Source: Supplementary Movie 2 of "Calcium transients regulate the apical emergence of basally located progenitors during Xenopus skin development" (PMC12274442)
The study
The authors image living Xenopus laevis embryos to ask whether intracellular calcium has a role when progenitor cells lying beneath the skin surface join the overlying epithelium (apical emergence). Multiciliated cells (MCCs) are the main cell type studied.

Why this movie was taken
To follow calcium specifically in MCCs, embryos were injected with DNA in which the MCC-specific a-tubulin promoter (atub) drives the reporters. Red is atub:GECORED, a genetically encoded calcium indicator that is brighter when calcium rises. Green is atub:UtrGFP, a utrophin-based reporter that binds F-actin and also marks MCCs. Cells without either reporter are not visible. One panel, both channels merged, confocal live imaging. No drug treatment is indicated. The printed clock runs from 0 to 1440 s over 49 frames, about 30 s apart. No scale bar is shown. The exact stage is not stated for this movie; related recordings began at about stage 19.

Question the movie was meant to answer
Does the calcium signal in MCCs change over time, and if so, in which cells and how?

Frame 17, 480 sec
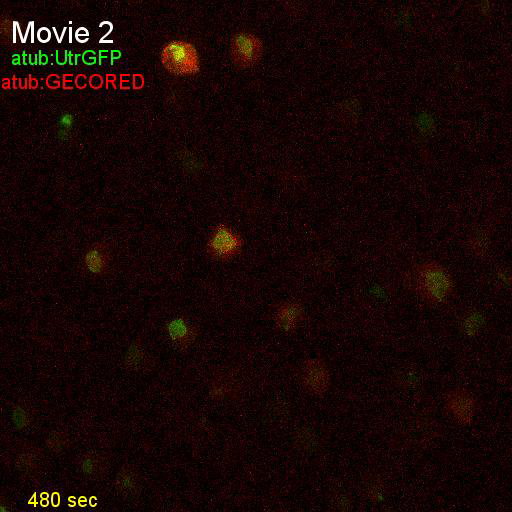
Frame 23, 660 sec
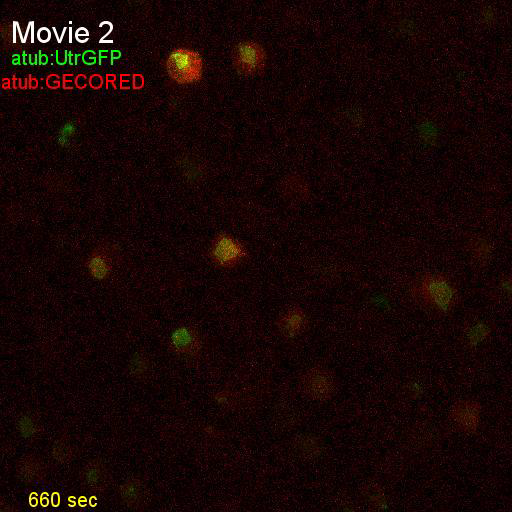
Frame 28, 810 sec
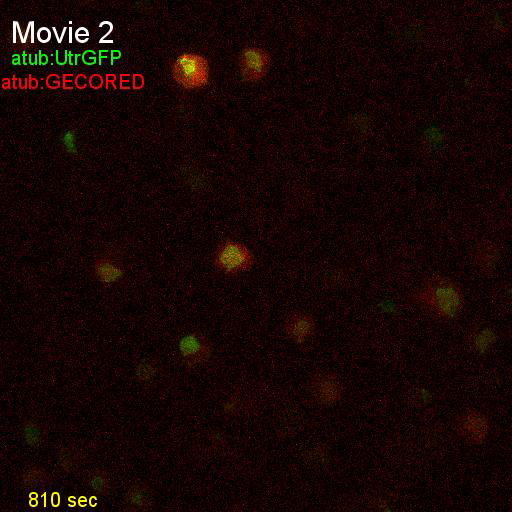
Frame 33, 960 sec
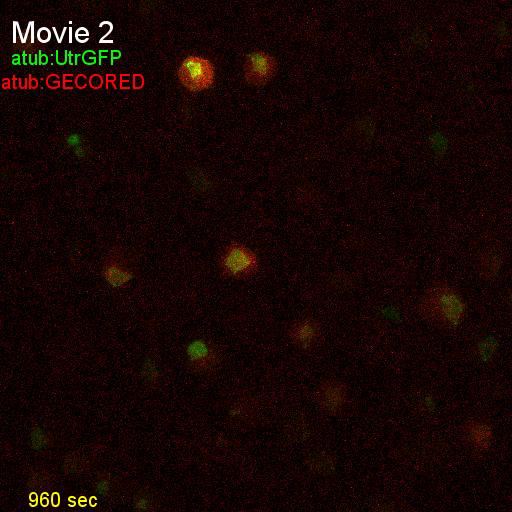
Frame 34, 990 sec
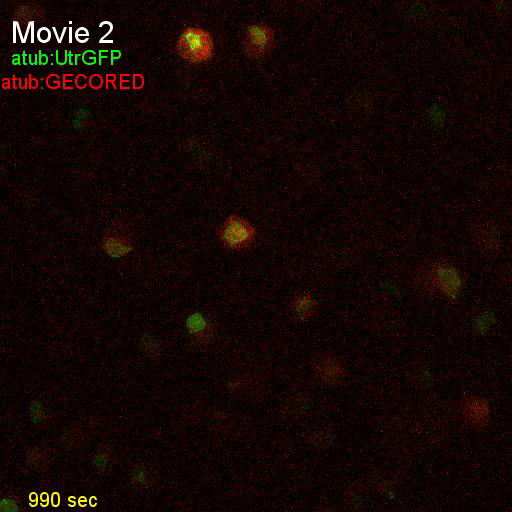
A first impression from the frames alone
One MCC fires five brief calcium pulses that may follow a roughly 145 s rhythm with missed beats. Seen in frames: GECO-RED rises across this cell at 420, 690, 870, 1140 and 1290 s, each time near baseline one sample later, while UtrGFP and neighbours hold steady. Inference: the notes call the spacing irregular, but 270, 180, 270 and 150 s resemble 2, 1, 2 and 1 cycles of about 145 s, with one interval off by about one sample. Because pulses last about one sample or less, 30 s sampling could miss whole beats, so skipped beats are expected even if the cell is regular. Five events, and a recording break inside one interval, make a chance fit quite possible. A built-in refill or recovery time in stores or channels would be one explanation.

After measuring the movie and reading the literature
Calcium flashes in a skin cell: rhythm unproven
One developing ciliated skin cell in a frog embryo really does flash with calcium five times in 15 minutes, but its timing fits random firing as well as a clock that skips beats; only 1 of 5 repeatedly flashing cells timed in another movie looked more clock-like than chance.

The test that would settle the rhythm, imaging every 1-2 s over many intervals, cannot be run on these data. What follows rests on five pulses in one cell, plus five timed cells in one other movie.

The five pulses are real. In the broad, faint MCC, GECO-RED nearly doubles at 420, 690, 870, 1140 and 1290 s, each for a single 30 s sample, while the actin reporter in the same pixels stays flat and 0 of 12 other tracked cells rises with it. A matched template gives 12-18 SD and nothing one sample earlier or later. Focus, drift and lamp changes do not explain this. The field jumps once, inside the 870-1140 s interval.

The rhythm is a separate claim, and this cell does not support it. On a 145 s grid the events fall at 0, 1.86, 3.10, 4.97 and 6.0 cycles. Random firing after a dead time fits as well in 19-42% of simulations, and several unrelated periods also fit. Losing beats between samples needs a pulse with a 10-15 s plateau, because decaying pulses would be caught at more varied heights. The authors report about 20 s, and no extra shorter transients at 15 s sampling.

Elsewhere, control cells in Movies 1 and 8 pulse repeatedly. None of 14 tracked cells under 2APB does, about 11 of them bright enough to test; the U73122 field is too empty to say much. Of five Movie 1 cells with at least four pulses, four are no more regular than chance. One has seven pulses spaced 5, 4, 5, 9, 5 and 9 frames, with a flat membrane channel. It beats random firing at p about 0.002-0.004, or roughly 0.01-0.03 after allowing for six cells (my estimate), but shuffling its own intervals gives 0.096. It is a lead.

There is a clock conflict. Movie 1 prints 30 s per frame, yet the same events in Fig. 1B are labelled at 20 s per frame. That cell's cycle is 138 s or 92 s, so it cannot confirm 145 s.

The simplest reading, inferred rather than tested here, is IP3-driven release, a recovery time, then chance. Random spiking with recovery is known for IP3 signalling in other cells, and repeated MCC bursts have been called stochastic. The source reports pulses, durations and counts; I found no interval analysis, though Supplementary Fig. 2 and Fig. 6 were not opened. Under fast imaging, lost beats predict no doubled gaps, true skipping predicts persistent doubles, and random firing predicts a broad tail.

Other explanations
1) Regular clock near 145-150 s with beats lost between samples, about 8%. For: intervals resemble 2,1,2,1; a 10-15 s plateau would be captured 47-63% of the time and gives amplitudes this even with P 0.29-0.73. Against: timing is not above chance; a purely decaying pulse gives such even amplitudes with P about 0.03; authors report about 20 s duration and no extra shorter transients at 15 s sampling. 2) Noisy cycle that truly skips beats, about 15%. For: Movie 1 cell with intervals 5,4,5,9,5,9 frames. Against: its shuffled own intervals give p=0.096; 4 of 5 cells lack it; its clock is disputed. 3) PLC pulses set the timing, about 5%. For: pulsed PLC sensor in Movie 7 and Fig. 4. Against: Movie 7 peaks, in one cell, are spaced 60-450 s, no fixed rhythm; never imaged with calcium in this cell. 4) Focus, drift or lamp artefact, under 2%: green and neighbours stay flat. Unquantified: time lost at the frame 33/34 jump would change one of the four intervals.

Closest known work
Nearest: PMC11942550 (opened, passages): GCaMP6s in developing Xenopus MCCs shows frequent repeated bursts described as stochastic, with an IP3-calcium pathway. Same phenomenon; no rhythm claim in passages seen. PMC12274442 (source, opened): same pulses, duration, counts, PLC dependence; no interval analysis found. PMC2917103 (opened, passages): IP3 calcium spikes in other cells are random sequences after a deterministic recovery time, and become regular when the mean interval nears it; same explanation, different cells. PMC12373179 and PMC10754692: abstracts only. Left as new: interval measurements for one MCC and five Movie 1 cells, with one lattice-like cell; searches found no skipped-beat rhythm in MCCs.

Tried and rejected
Whole-field blob census of the main movie failed (drift and text-locked registration); replaced by tracked cells. First Movie 1 tracker drifted to brighter neighbours and lost pulses (it found only 3 of the 7 in the lattice-like cell); replaced by fixed templates with the membrane channel as control, Movie 1 drift being about 6 px. In that cell the signal dims from 92 to 30 and no pulse is seen after frame 45, so an end to firing cannot be separated from loss of the cell; a broad hump at frame 3 (z 4.4) was not counted. Some Movie 1 events of other cells lie near a brightness step at frames 78-80 or at frame 1, so their intervals are less certain. Many periods besides 150 s (31-60, 65-68, 75, 87-90 s) fit the five main events within 15 s. No weak pulse at supposed missed beats: highest non-event z is 3.1 at 330 s, off the 145 s grid. Movie 8 has too few pulses per site for timing.

